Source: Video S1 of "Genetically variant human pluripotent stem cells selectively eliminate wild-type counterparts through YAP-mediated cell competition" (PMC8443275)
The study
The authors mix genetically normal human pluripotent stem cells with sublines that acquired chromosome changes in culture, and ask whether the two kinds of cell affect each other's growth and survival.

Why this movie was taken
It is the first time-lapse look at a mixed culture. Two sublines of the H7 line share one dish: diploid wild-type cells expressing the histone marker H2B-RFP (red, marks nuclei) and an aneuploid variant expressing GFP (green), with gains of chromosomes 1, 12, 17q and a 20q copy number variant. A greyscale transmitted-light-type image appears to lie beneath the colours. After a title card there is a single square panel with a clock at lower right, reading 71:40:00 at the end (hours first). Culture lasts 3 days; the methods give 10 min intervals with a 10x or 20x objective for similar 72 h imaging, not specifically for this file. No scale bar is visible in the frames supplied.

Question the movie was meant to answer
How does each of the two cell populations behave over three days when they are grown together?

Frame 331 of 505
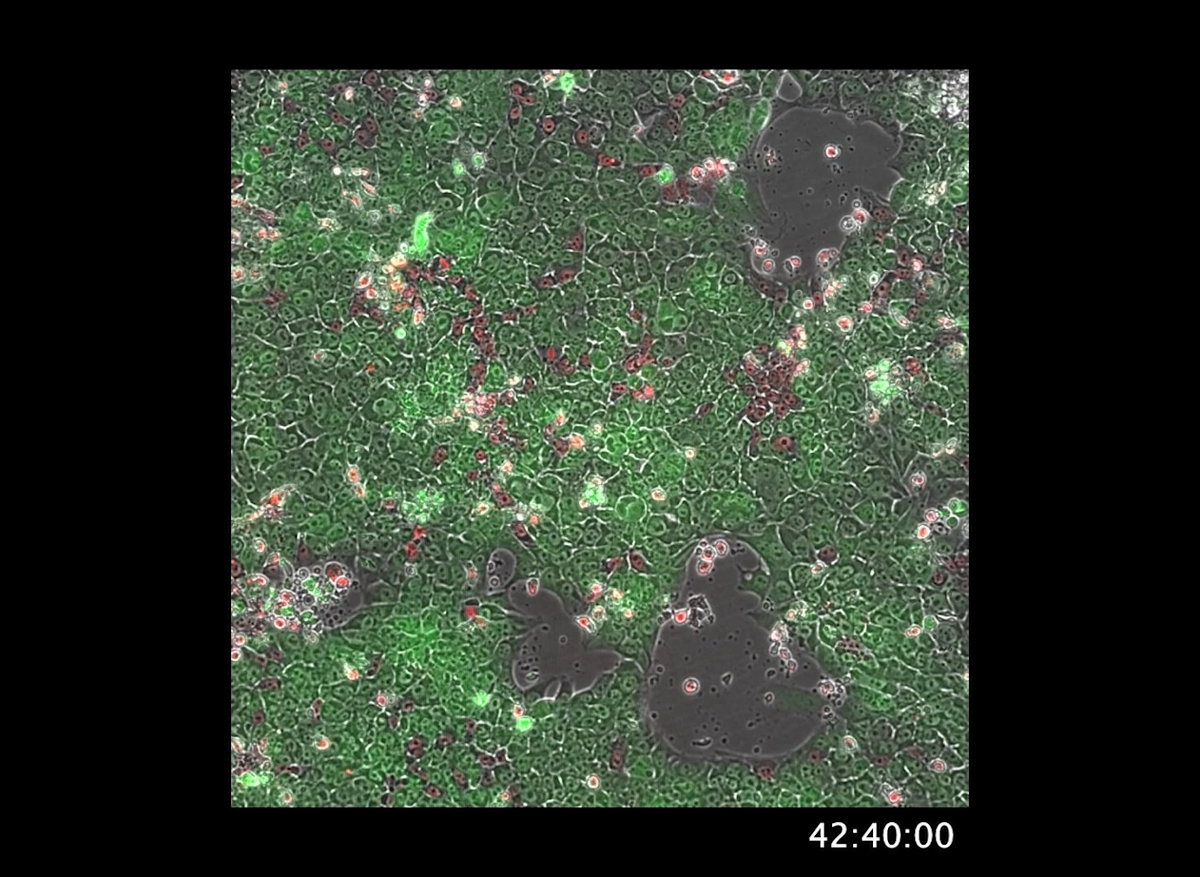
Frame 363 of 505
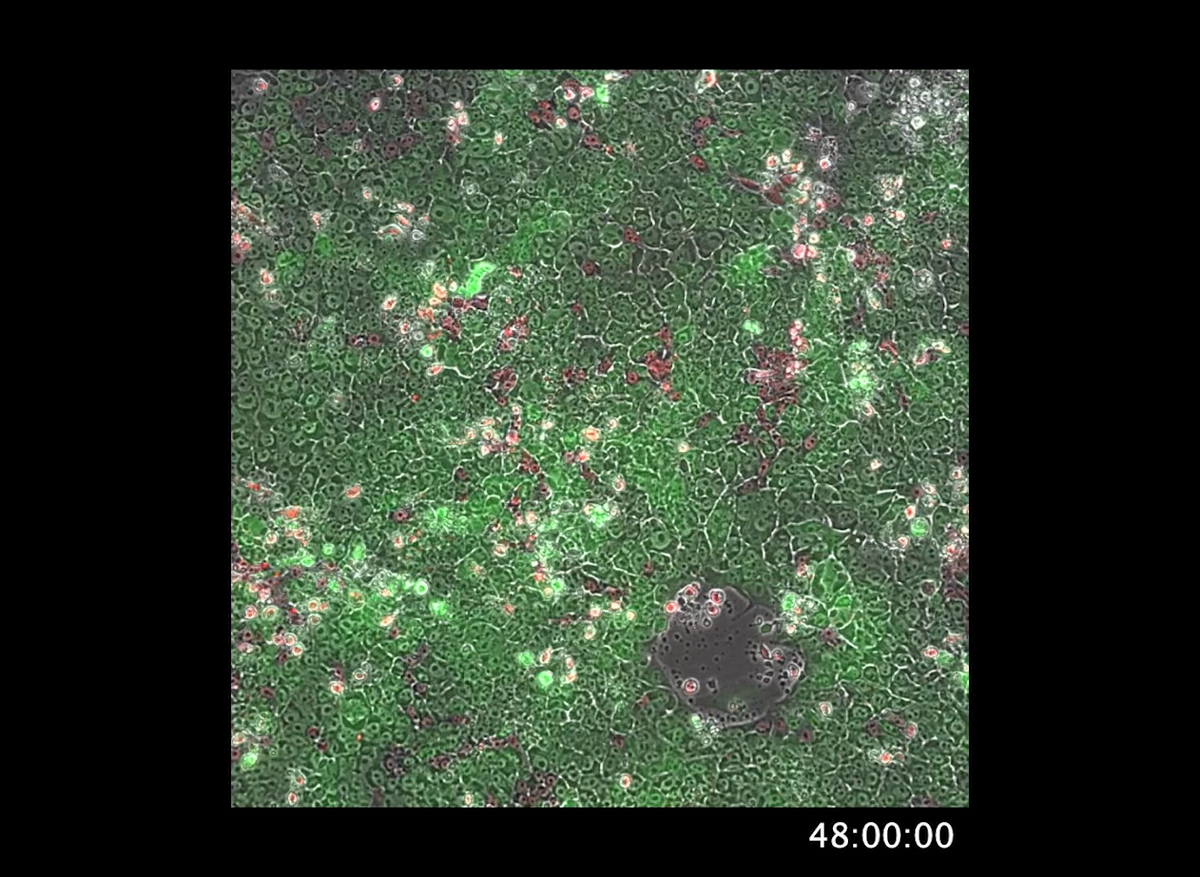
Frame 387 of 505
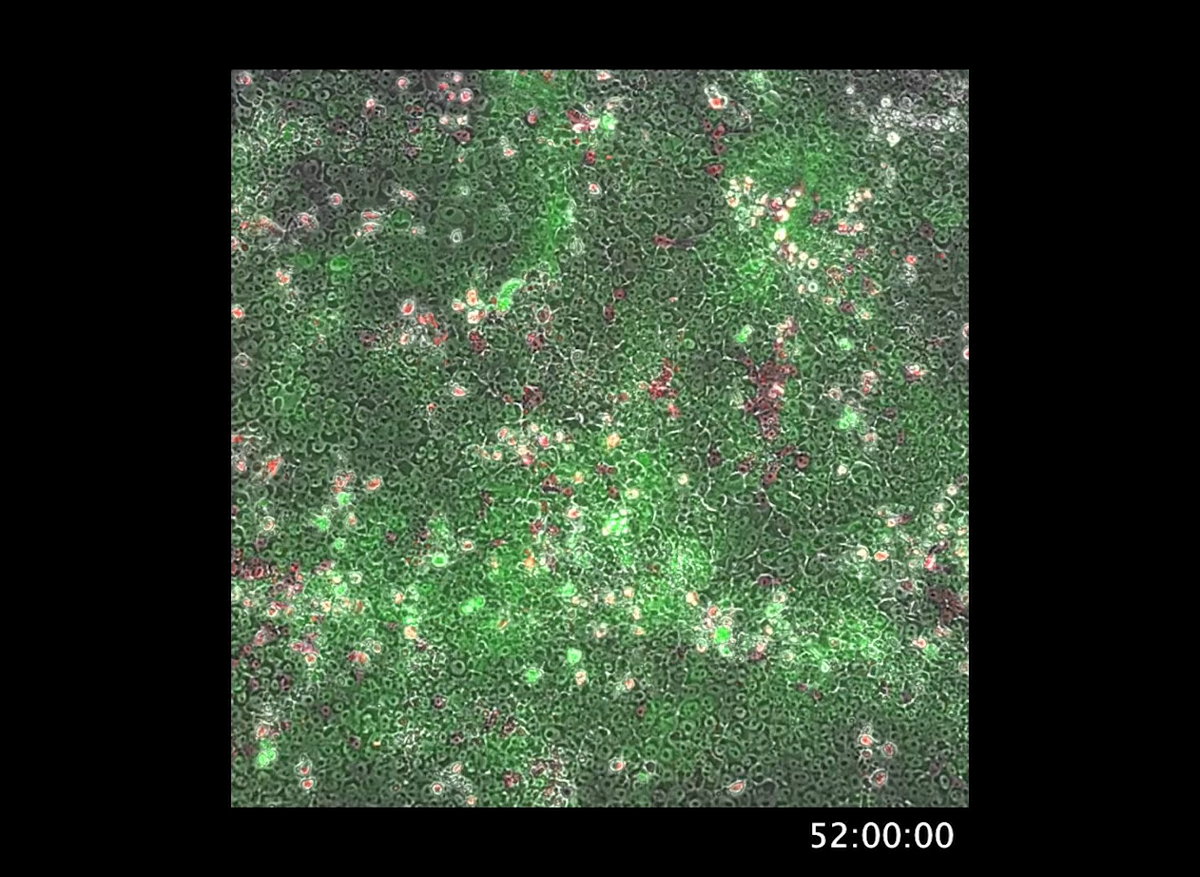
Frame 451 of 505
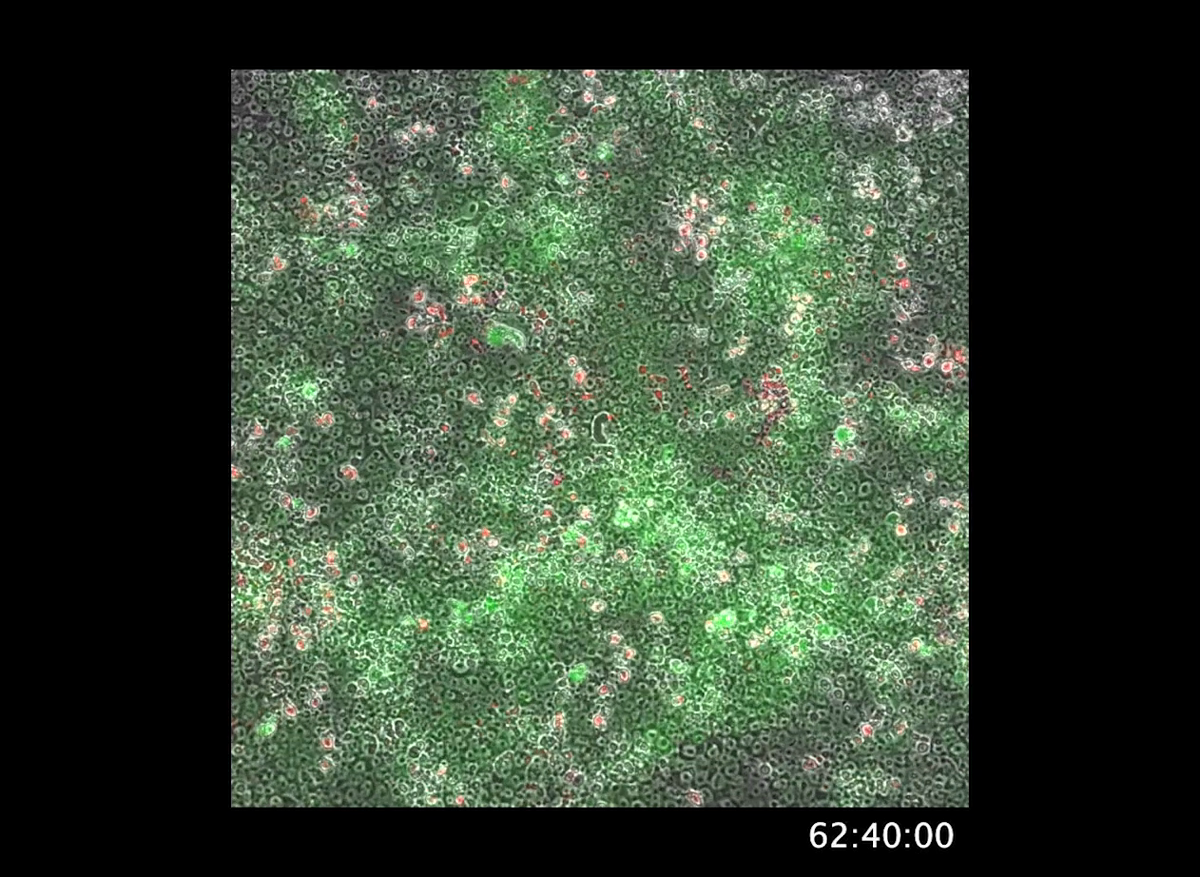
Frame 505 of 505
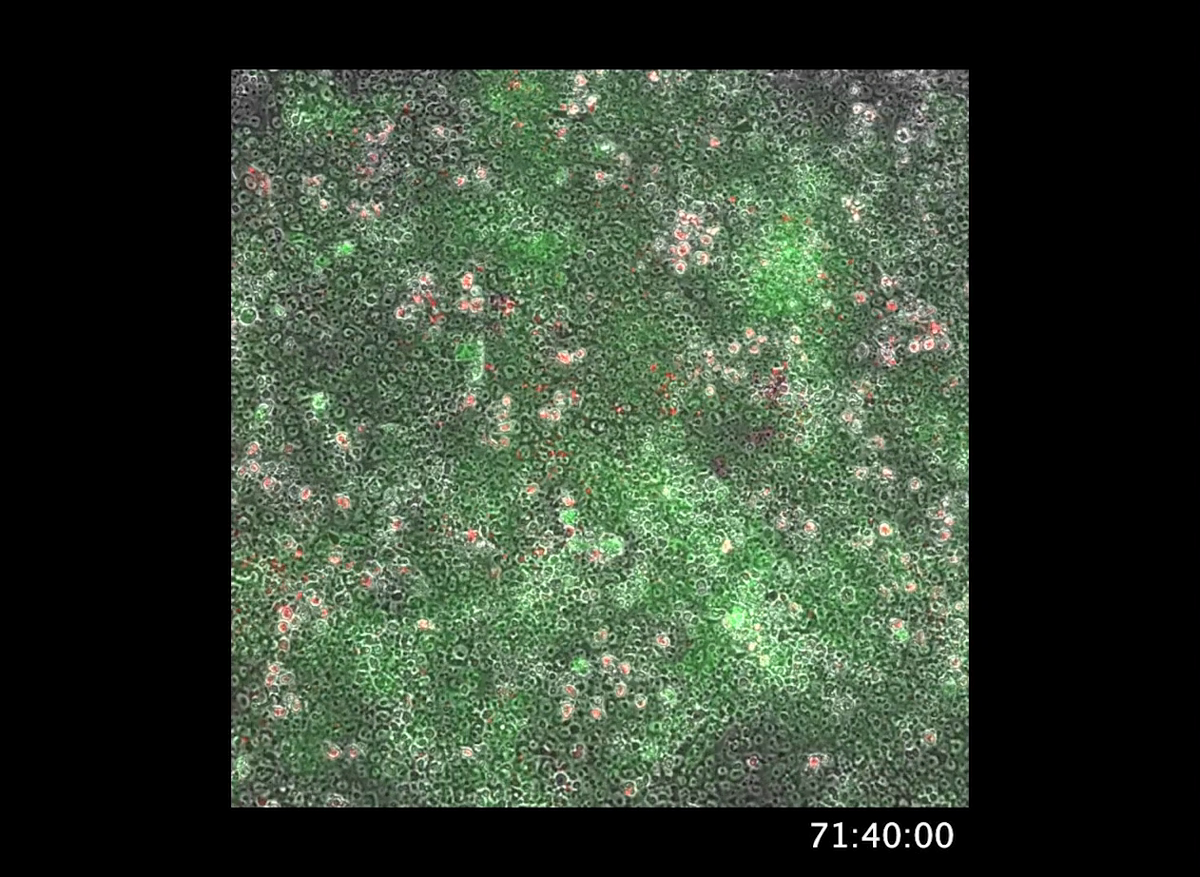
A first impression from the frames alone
A dying wild-type cluster leaves intense H2B-RFP specks that disperse inside the variant sheet and last to the end, as expected if variants engulf wild-type chromatin. Seen: the compact cluster at 52:20 becomes several separate bright bodies by 54:50. By 59:40 these are small, intense specks, mostly without the bright halo of corpses lying on the sheet. From 62:00 to 71:40 the specks remain and appear spread over a wider patch than the original cluster. Established: epithelial and pluripotent cells can take up apoptotic neighbours, and H2B fusion proteins can stay bright in condensed chromatin. Inference: specks that move apart with the sheet fit chromatin carried in several moving or dividing variants better than one trapped corpse pile. If so, clearance begins late and corpse counts understate death.

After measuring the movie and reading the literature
Dead normal stem cells linger inside mutant sheet
When one trapped patch of normal human stem cells dies among mutant neighbours, at least two dead nuclei shrink to bright specks and stay within the mutant layer for about 17 hours instead of staying as floating corpses, and whether the neighbours have swallowed them is likely but not shown.

What is missing comes first. Uptake needs proof of enclosure, and I could not get it. In the one suitable movie, Video S4, a sweep I read as moving through depth gave 45 linked H2B objects; 5 had variant GFP on all eight sides, but none was also seen to begin and end within the sweep (0 of 45). Inheritance through division could not be scored, and no membrane or acid-compartment marker exists here.

What is seen is narrower. In Video 1 a pocket of wild-type nuclei near the centre rounds into five or six haloed bodies at frames 398-404, loses the haloes over the next several hours, and leaves compact red specks to the end. Two bodies were followed for 17-18 h. In both, the phase ring faded, area roughly halved or more, and red rose from its post-rounding level. This is condensed chromatin held near the focal plane; neighbouring corpses that keep their haloes argue against a focus shift.

The first reader's key argument was that the specks disperse with the sheet. Spread rises and falls, from 17.5 to 27 px with a dip to 14, and haloed corpses correlate with the surrounding texture at least as well as haloless ones (0.60 versus 0.49). It does not support uptake. Nor are such specks special to variants: Figure 2H shows bright H2B fragments in wild-type-only regions. The dimmer GFP over both specks to the end suits a fragment between cells as well as one in a large vacuole.

Some evidence does lean towards uptake. A brighter variant in S4 holds round dark vacuole-like holes, and Figure 3A shows round GFP holes beside the dying cluster from +4 h, several matching H2B-RFP or caspase spots. I put uptake of some fragments at 60%, and of the Video 1 specks at 50%.

The paper prints these images but its text speaks of extrusion. Figures 1 and 2 add no account of corpse fate; Figures S3, S4 and S7 were not opened. The nearest opened paper, PMC8085119, already shows mouse blastomeres engulfing dead neighbours more often than extruding them. What would be new is aneuploid human winners doing so to wild-type losers, and that remains a hypothesis. A membrane-marked variant line with a pH-sensitive corpse label would decide it.

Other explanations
1. Fragments squeezed between or under variants, not internalised (~40% for the Video 1 specks). For: no complete depth enclosure, 0 of 45; persistent local GFP dip in 2 of 2 tracks. Against: isolated round holes inside one brighter variant.
2. Corpses all extruded apically, as the paper's text says (~10% incl. focus effects for these specks). For: many haloed corpses persist to 505. Against: 2 of 2 long tracks lose the halo while others keep it; S4 fragments are ringed by GFP.
3. Focus or display artefact. For: phase background and texture change late. Against: specks become smaller and redder.
4. Ordinary corpse fragments with no variant role. For: Figure 2H shows many bright H2B fragments in the all-wild-type middle region, so specks alone do not need variants. Not excluded; it removes any claim that the specks are specific to variants.
5. Other cells drifting in: unlikely for the two linked tracks, open for the rest.

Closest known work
PMC8085119 (opened, passages): in mouse blastocysts over 20% of apoptotic cells were engulfed by neighbouring blastomeres and not more than 10% were extruded into cavities. Same: embryonic neighbours clear dead cells, by uptake more than extrusion. Differs: fixed mouse embryos, no aneuploid winners. Left as new: only the possible case of aneuploid human stem cells taking up wild-type losers, which is untested here.
PMC6695441 (abstract only): 21 normal tissue lines phagocytose.
PMC11390485 (abstract only): hair follicle stem cells clear dead neighbours.
PMC10820806, PMC10971546 (abstracts only): pluripotent cell competition; no uptake in the abstract text seen.
Seven searches found no paper on variant hPSCs engulfing losers, in open titles and abstracts only.

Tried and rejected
Optical-flow tracking gave no output, replaced in a check. Co-movement rejected as a test: haloed corpses correlate with surrounding texture at least as well. Field-wide haloless count rejected: background rises. Small-bright count: main 2 rising to 10, z-VAD 0 at six frames, but z-VAD nuclei are about 8 times larger in pixel area, so not a valid control. Depth enclosure: 0 of 45 closed at both ends. Dispersal not monotonic. Specificity to variants not supported: bright fragments occur in wild-type-only regions. Late start of clearance not supported: S4, from day 2, already shows fragments. Undercounting of death: direction unknown.

